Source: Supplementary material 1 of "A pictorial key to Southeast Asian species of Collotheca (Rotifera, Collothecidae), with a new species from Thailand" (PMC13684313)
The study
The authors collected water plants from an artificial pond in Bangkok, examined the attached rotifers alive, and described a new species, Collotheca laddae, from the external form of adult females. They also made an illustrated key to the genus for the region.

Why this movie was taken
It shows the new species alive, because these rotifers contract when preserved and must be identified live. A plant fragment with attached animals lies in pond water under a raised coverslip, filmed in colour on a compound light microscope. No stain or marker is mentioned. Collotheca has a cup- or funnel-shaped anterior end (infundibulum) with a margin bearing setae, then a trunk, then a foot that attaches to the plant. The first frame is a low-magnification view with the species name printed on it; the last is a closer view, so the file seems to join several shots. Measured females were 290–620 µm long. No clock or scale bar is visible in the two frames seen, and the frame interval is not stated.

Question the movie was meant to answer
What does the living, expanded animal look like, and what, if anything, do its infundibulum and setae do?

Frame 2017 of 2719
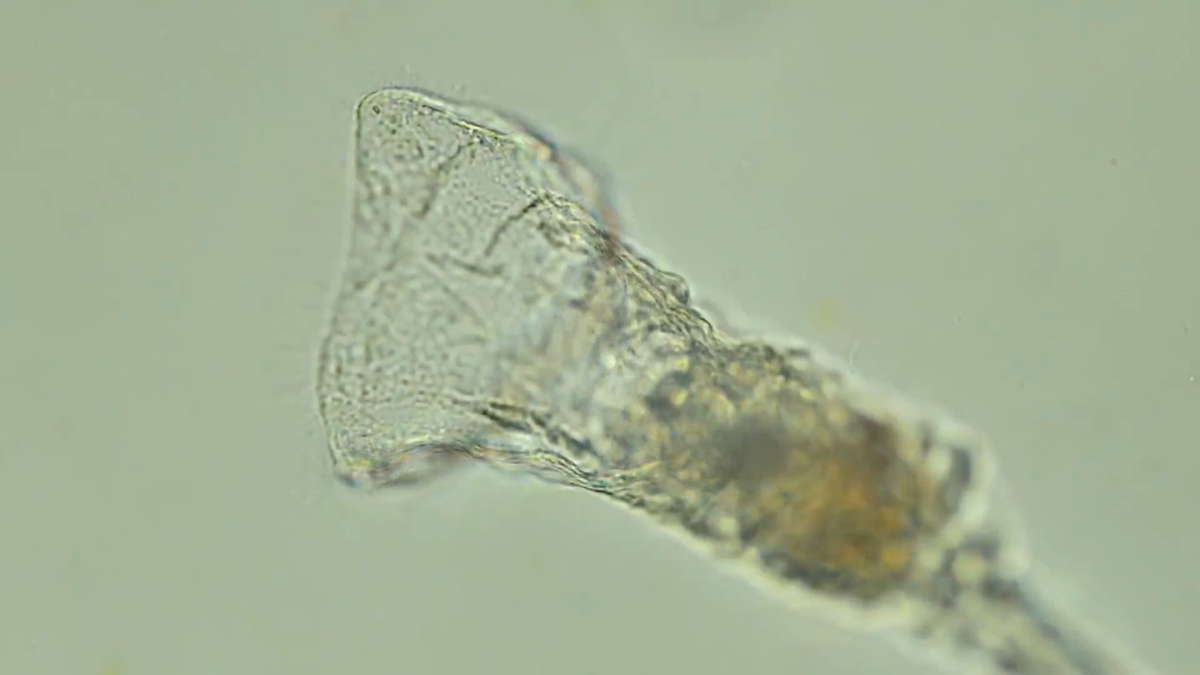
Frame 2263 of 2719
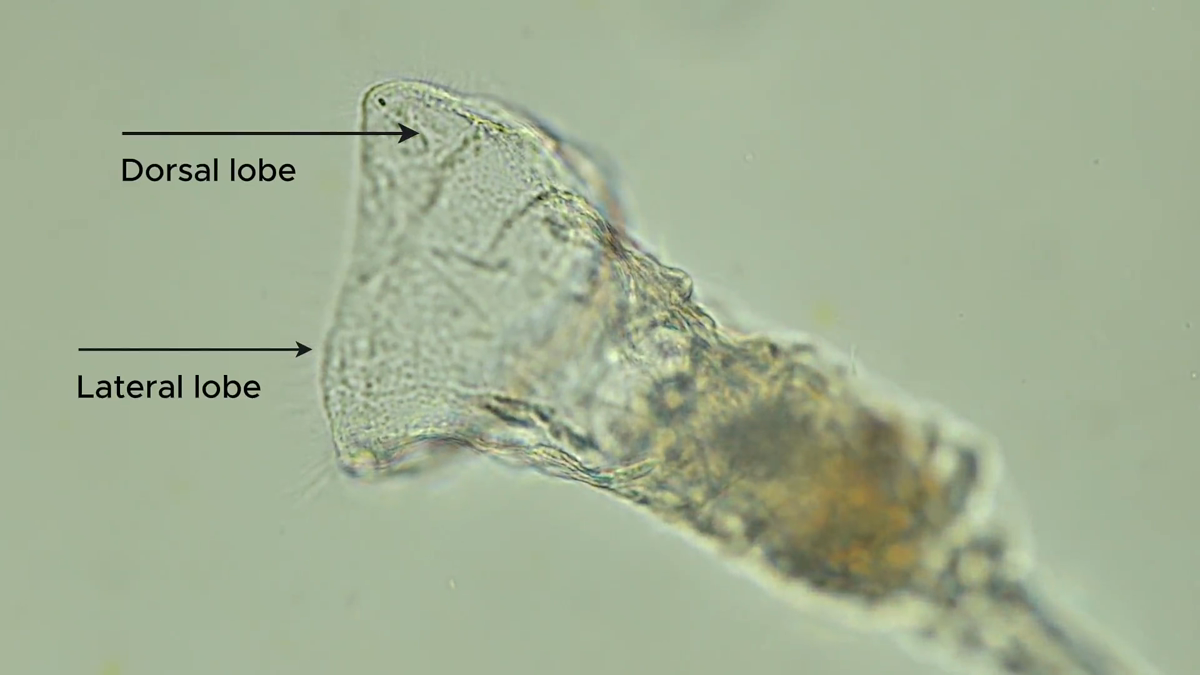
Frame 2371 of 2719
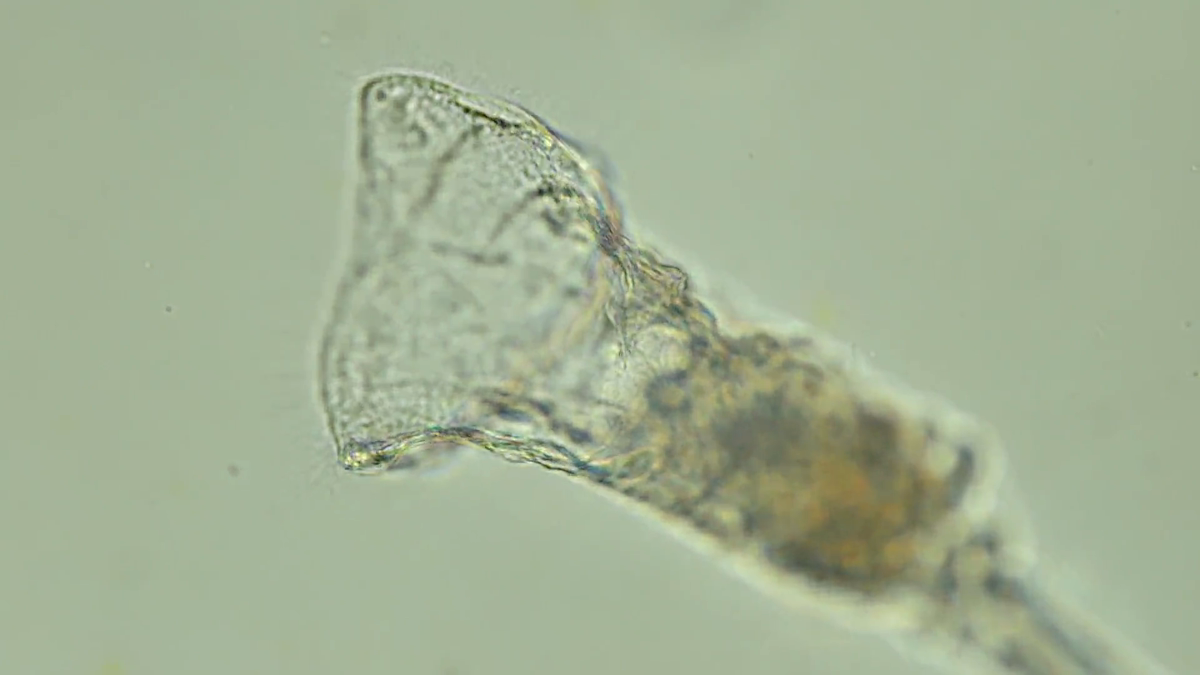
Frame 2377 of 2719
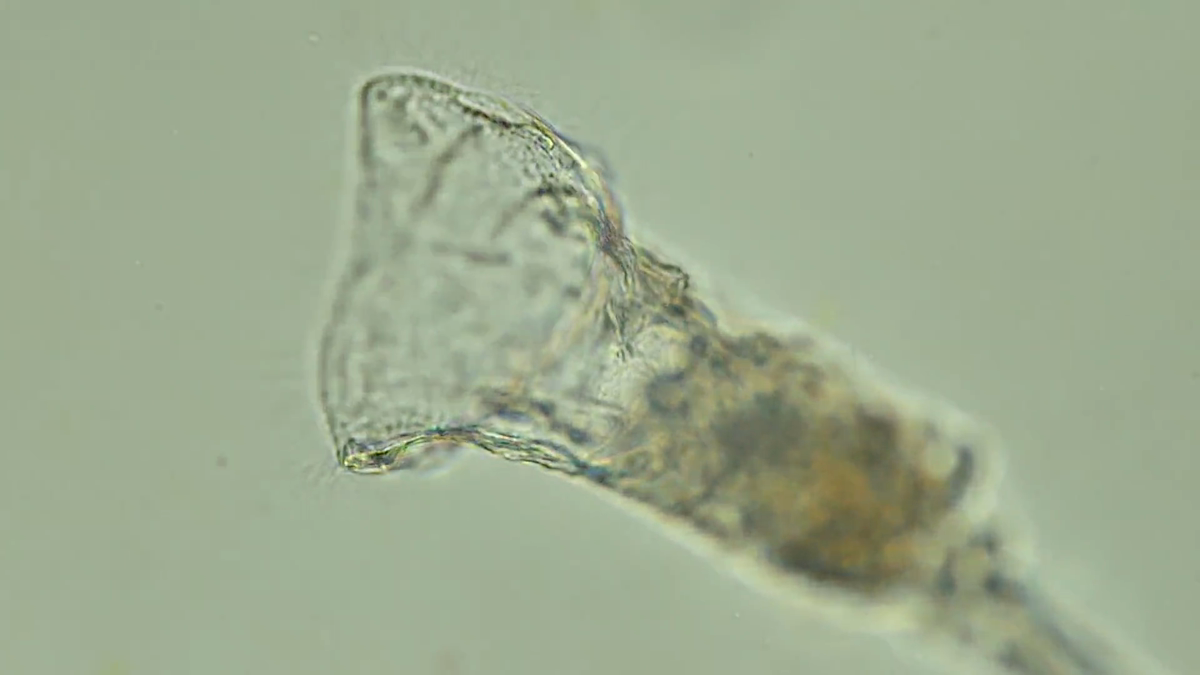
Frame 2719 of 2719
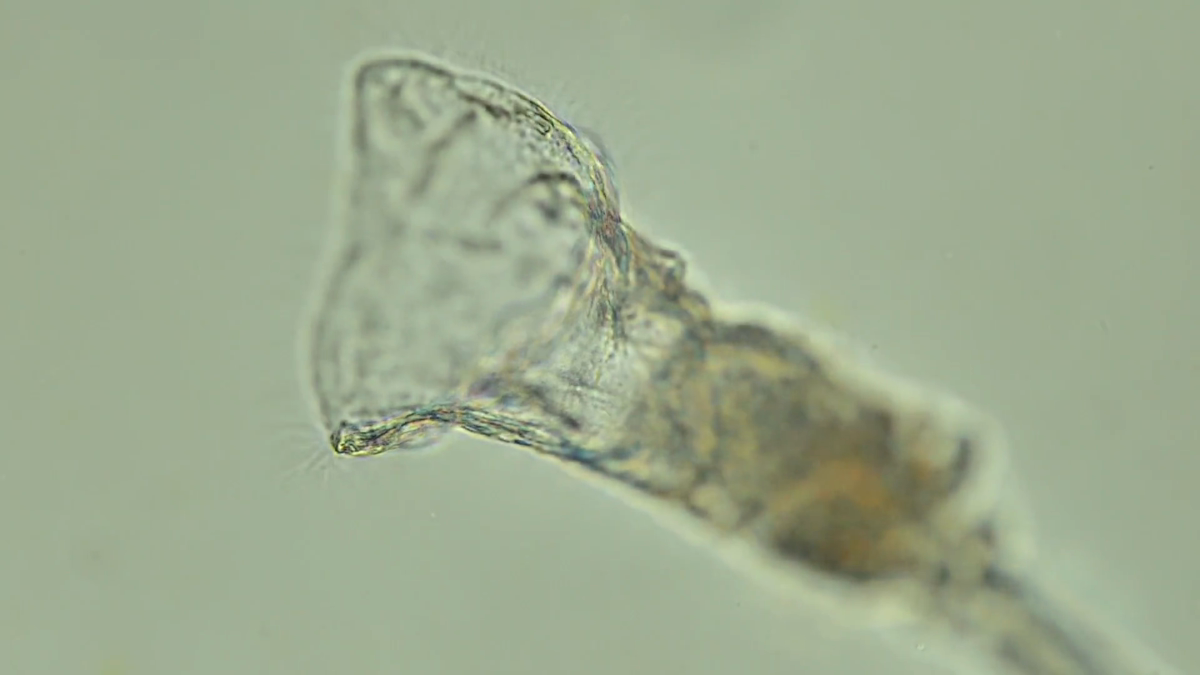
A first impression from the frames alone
The open trap drives a current that carries specks away from its mouth. Seen: between frames 2330 and 2377 two specks move steadily away from the rim, and the one starting beside the corner travels farther than the one already out ahead. Others come up the flank, bend round the corner and leave ahead, and none enters the funnel. Notes for 631-973 record the same pattern with the animal facing the other way. Known: adult Collotheca are treated as funnel traps, with setae said to guide prey. Inference: flow that bends and is fastest near the rim is made by the animal. An outward plume is odd for a trap. It could draw fresh water along the flanks, shed waste, spread a chemical signal, or be the outer half of a recirculating vortex.

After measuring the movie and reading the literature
Tiny funnel predator pushes water away from its mouth
In close-up shots of a living funnel-mouthed rotifer, all 20 specks tracked in the water ahead of its mouth moved away from it, after water had curved in along the sides and round the rim, although its describers suggested that the current may carry food toward the funnel.

Tests that could not be run come first: there is no contracted animal, no tracer beads and no clock, the setal stroke is not resolved, and water inside the funnel and next to the fringe could not be tracked.

Collotheca is usually described as an ambush predator. The describers of C. laddae say its short setae generate a strong current, cite this movie, and suggest that the current may carry algae toward the funnel. The first reader saw specks going the other way.

In the close-ups that holds. Ahead of the rim, 23 of 23 tracks, or 20 distinct specks, moved away from the mouth, in five of nine windows and with the animal facing either way; the other four windows gave no tracks there. Specks near the mouth axis did so too, from about a quarter of a rim width ahead. Beside the funnel, 14 of 17 tracks moved forward, none backward, and 15 closed in on the axis. Shuffling the frames gave no anterior tracks in any window, and inserted specks were recovered equally well in both directions.

Some results go against a simple reading. In the low-power shot, six of ten tracks ahead of the rim moved inward. Nearly all belong to two large blurred bodies that hop and reverse, so I treat them as swimmers, but inflow at their depth is not ruled out. The claim that flow is fastest near the rim fails in pooled speeds (p=0.37), though 17 of 23 anterior specks slow as they leave (p=0.035).

Convergence from both sides, turning with the animal, points to a current made by the animal. That the setae drive it is inferred from the authors' statement. Function is untested. A dead-end funnel has no through-current, so an outward plume may be the visible part of an eddy that returns at the fringe, inside the funnel or at another depth. Backward playback is unlikely but cannot be excluded from slow flow alone.

The current is in the source paper; its outward direction is not, and runs against the suggested transport. Its figures could not be opened. An earlier family account mentions currents from short cilia without direction. Choanoflagellates are a known case of large-scale flow away from the collar base during feeding, so I call this a new case of a known kind. The older rotifer monographs could not be checked.

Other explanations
1. Stage drift or bulk slide flow: opposed by convergence from both sides (15 of 17 flank tracks), reversal with orientation, small image shift. 0.02.

2. Outer half of a recirculating feeding eddy, with return at another depth, in the setal zone or in the funnel: not excluded, and compatible with the best explanation. For: dead-end funnel; far tracks curving sideways; inward movement of two blurred bodies at another depth in 296-601, if they are partly carried. Against: 0 of 20 inward specks in the close-ups. 0.45.

3. Self-propelled specks: against, 20 of 20 small specks share one direction ahead and converge at the flanks. Hopping and reversal mark the two large bodies as swimmers. 0.04.

4. Backward playback: would turn intake into a plume. Slow flow cannot exclude it; it would require all five informative windows to be reversed, and no mirror repeat of the close-ups was found. 0.03.

5. Coverslip confinement: may shape the side return, untested; unlikely to set the sign at the rim.

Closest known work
Nearest: PMC13684313 (source; text opened): same animal and movie, reports a seta-driven current; differs in suggesting transport toward the funnel and giving no direction. What is left as new is only the direction: in along the flanks, out ahead. It cites Hudson 1885, Hudson & Gosse 1886 and Nipkow 1961 for beating setae in other Collotheca; I could not open these and they may give a direction.

PMC3713350 (opened): Collothecidae prey guided by long cilia, the funnel and a 'water current created by the beating of short cilia'; no direction measured.

PMC4012994 (passages opened): choanoflagellates, large-scale flow away from the collar base with prey caught on the collar; precedent for feeding beside an outward flow. Differs: porous collar, single cell.

PMC7616088 (passages opened): cup-shaped choanoflagellate colonies; differs because water passes through the cup wall.

Rotifer flow searches returned nothing on collothecid flow direction beyond the first two papers.

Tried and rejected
First tracker without a body mask: body texture, equal to shuffled, discarded. Pooled speed against rim distance: no trend, against the reader's claim. Search inside the funnel after registration: no clear track, but contrast is poor, so not evidence of absence. Low-power shot 296-601 as a wider flow map: 6 of 10 anterior tracks inward, nearly all from two hopping, reversing bodies; not used as tracers. Boomerang editing in 296-601: not supported, because the two bodies jump at different times and the similarity pattern follows a focus sweep. Windows 1086-1246 and 1381-1521 uninformative. 'Behind' tracks: 13 forward, 7 backward; they include a cluster from a large blurred body in 1846-1996 and were not used.

